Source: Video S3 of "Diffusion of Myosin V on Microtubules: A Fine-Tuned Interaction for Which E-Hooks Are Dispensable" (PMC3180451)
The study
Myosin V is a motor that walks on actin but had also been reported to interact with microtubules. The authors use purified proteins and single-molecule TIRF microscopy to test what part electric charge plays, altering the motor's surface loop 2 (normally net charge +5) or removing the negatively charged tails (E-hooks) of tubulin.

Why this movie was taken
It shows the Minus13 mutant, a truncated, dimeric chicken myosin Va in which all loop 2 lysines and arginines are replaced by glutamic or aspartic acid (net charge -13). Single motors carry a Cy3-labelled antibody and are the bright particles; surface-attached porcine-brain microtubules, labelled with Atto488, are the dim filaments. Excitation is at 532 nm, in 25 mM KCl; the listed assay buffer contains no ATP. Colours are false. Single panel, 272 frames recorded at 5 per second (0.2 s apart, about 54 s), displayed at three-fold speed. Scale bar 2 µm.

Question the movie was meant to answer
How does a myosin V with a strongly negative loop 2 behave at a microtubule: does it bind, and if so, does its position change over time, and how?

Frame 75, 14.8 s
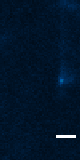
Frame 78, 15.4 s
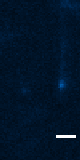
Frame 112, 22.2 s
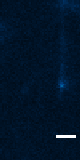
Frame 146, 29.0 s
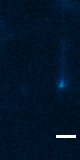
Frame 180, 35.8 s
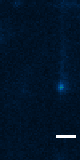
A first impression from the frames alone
Minus13 alternates between sliding and a nearly 19 s arrest, so one diffusion coefficient does not describe the track. Seen in frames: the motor runs about 1.35 µm, then stays within about 0.02 µm (measurement scatter) from 15.4 to 34.0 s, works loose and later slides at roughly 0.1 µm²/s. At that mobility it would typically have moved nearly 2 µm during the arrest. The background asks only whether position changes and does not predict a second, tight state. Inference: it may switch between few and many tubulin contacts, or between one and two engaged heads. If no nucleotide is present, a stable engagement of an empty head is a further guess. A snag on the glass or antibody is equally possible.

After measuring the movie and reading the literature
Sliding motor stops dead for nineteen seconds
In the one Minus13 track available, a fluorescent myosin V particle sliding randomly on a microtubule stayed fixed at one spot for about 19 seconds and then slid on again; why it stopped cannot be told from this movie.

The cause of this arrest could not be tested: there is one Minus13 track, and no raised filament, single-headed motor, nucleotide series or antibody-only movie. What can be established is the arrest itself.

A myosin V with a strongly negative actin-binding loop still slides at random along a microtubule. In 1 of 1 Minus13 track it also stops dead for about 19 s, then moves again. I tracked the particle in all 272 frames. After a 1.35 µm excursion it sits at one position from frame 78 to 171 with a scatter of 0.021 µm; a spot stuck to the glass in Video S4 scatters by 0.020 µm. Its mean squared displacement stays flat out to 8 s. Simulated diffusing tracks never stayed in a comparable range for more than 11 frames; the motor did for 97. Drift, repeated frames and saturation do not explain it. One diffusion coefficient therefore does not describe this track. But frames 12-64 are also slow, release is gradual, and the late motion is confined by the filament end, so two tidy modes are a simplification.

A shorter hold, about 6 s, occurs in 1 of the 3 wild-type movies, S4, on microtubules without tubulin tails. S2 and S1, on intact microtubules, show none beyond chance. With one track each, conditions cannot be compared.

Two causes fit. An intrinsic tight contact would match the paper's trapped state. A local snag would match the sharp position and the higher mobility near the filament end, where the spot is broader and scatters sideways. Against a fixed roadblock, both particles later cross the stopping place without another long stop. The particle may also hold several motors: its light falls more than twofold before the hold, and the antibody is bivalent. Against that, brightness does not step up at arrest; a later rise at frames 141-156 is unexplained. The reader's ideas about heads, contacts or nucleotide have no evidence here.

The paper, the nearest work opened, counts stationary and diffusing motors separately, names a trapped state and mentions passage from stationary to diffusing. One kymograph ends in an uncommented flat stretch. It pools any event moving over 300 nm both ways as diffusion and does not report return to arrest within a sliding track. Searches of open papers found no such report for myosin V on microtubules. What is left as new is one measured slide-arrest-slide sequence: real, a useful caution about the pooled coefficient, but ordinary in kind.

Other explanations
1. More than one motor per particle, about 12%, and it can coexist with the above. FOR: spot flux falls from about 10000 to 4000 units before the hold, and at the similar position near 7.6 µm at the end it is about 5000-5700, so several dyes are likely. The bivalent anti-FLAG antibody was mixed with about sevenfold excess motor (500 nM versus 11 µg/ml, about 73 nM assuming 150 kDa). A second free spot lies beside the motor at frames 74-75, just before arrest. AGAINST: flux does not step up at arrest (about 3900 before, 3600 after). UNCLEAR: flux rises to about 4900 around frames 141-156 with no change of position.
2. Chance within one diffusion coefficient: below 0.1%. Longest of 500 simulations was 11 frames against 97.
3. Stage, display or duplicate-frame artefact: below 1%.
4. A different particle took over at frame 78: about 3%. The last move is 0.34 µm in one frame, with no second spot seen on the line.
5. Microtubule end capture: about 2%. The hold is about 1.6 µm short of the visible end, and at the end the particle moves.

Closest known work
Nearest, opened: PMC3180451 (the source). Same motor, assay and movie: stationary and diffusing myosin V and a proposed trapped state. It treats them as classes of events. Left as new: one measured slide-arrest-slide sequence within a single Minus13 track, with its duration and precision.
PMC12629592 (passages opened): MCAK lattice diffusion summarised by one MSD slope, 0.023 µm²/s. Same type of measurement; no reversible arrest in the passages read.
PMC6713733 (opened): tau binding model; the search words gave nothing useful.
PMC4608688 (not opened; abstract): hidden Markov test for two-state diffusion in single tracks of the LFA-1 receptor. Same kind of analysis, other molecule.
From memory only, neither found nor opened: diffusing-to-static switching of single tau, and Ali and colleagues' myosin V diffusion work. Leads, not tests.

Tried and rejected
- Drift, repeated frames and saturation as causes: none fits.
- A brightness step marking a second motor at arrest: not found.
- Fixed roadblock at 8.41 µm: crossed three times later without a long stop.
- Three mobility states instead of two: BIC does not favour it in S3 (-509 versus -513).
- A two-state fit as proof by itself: rejected. The glass-stuck spot also prefers two states by 9 BIC units and S2 by 14; S1 prefers one. Only S3 (187) and S4 (126) are convincing.
- The end-confined late phase as clean free diffusion: rejected, its MSD saturates.
- Repeat visits to one S4 site as strong evidence for a snag: weakened, since the first stop lasted only 9 frames.

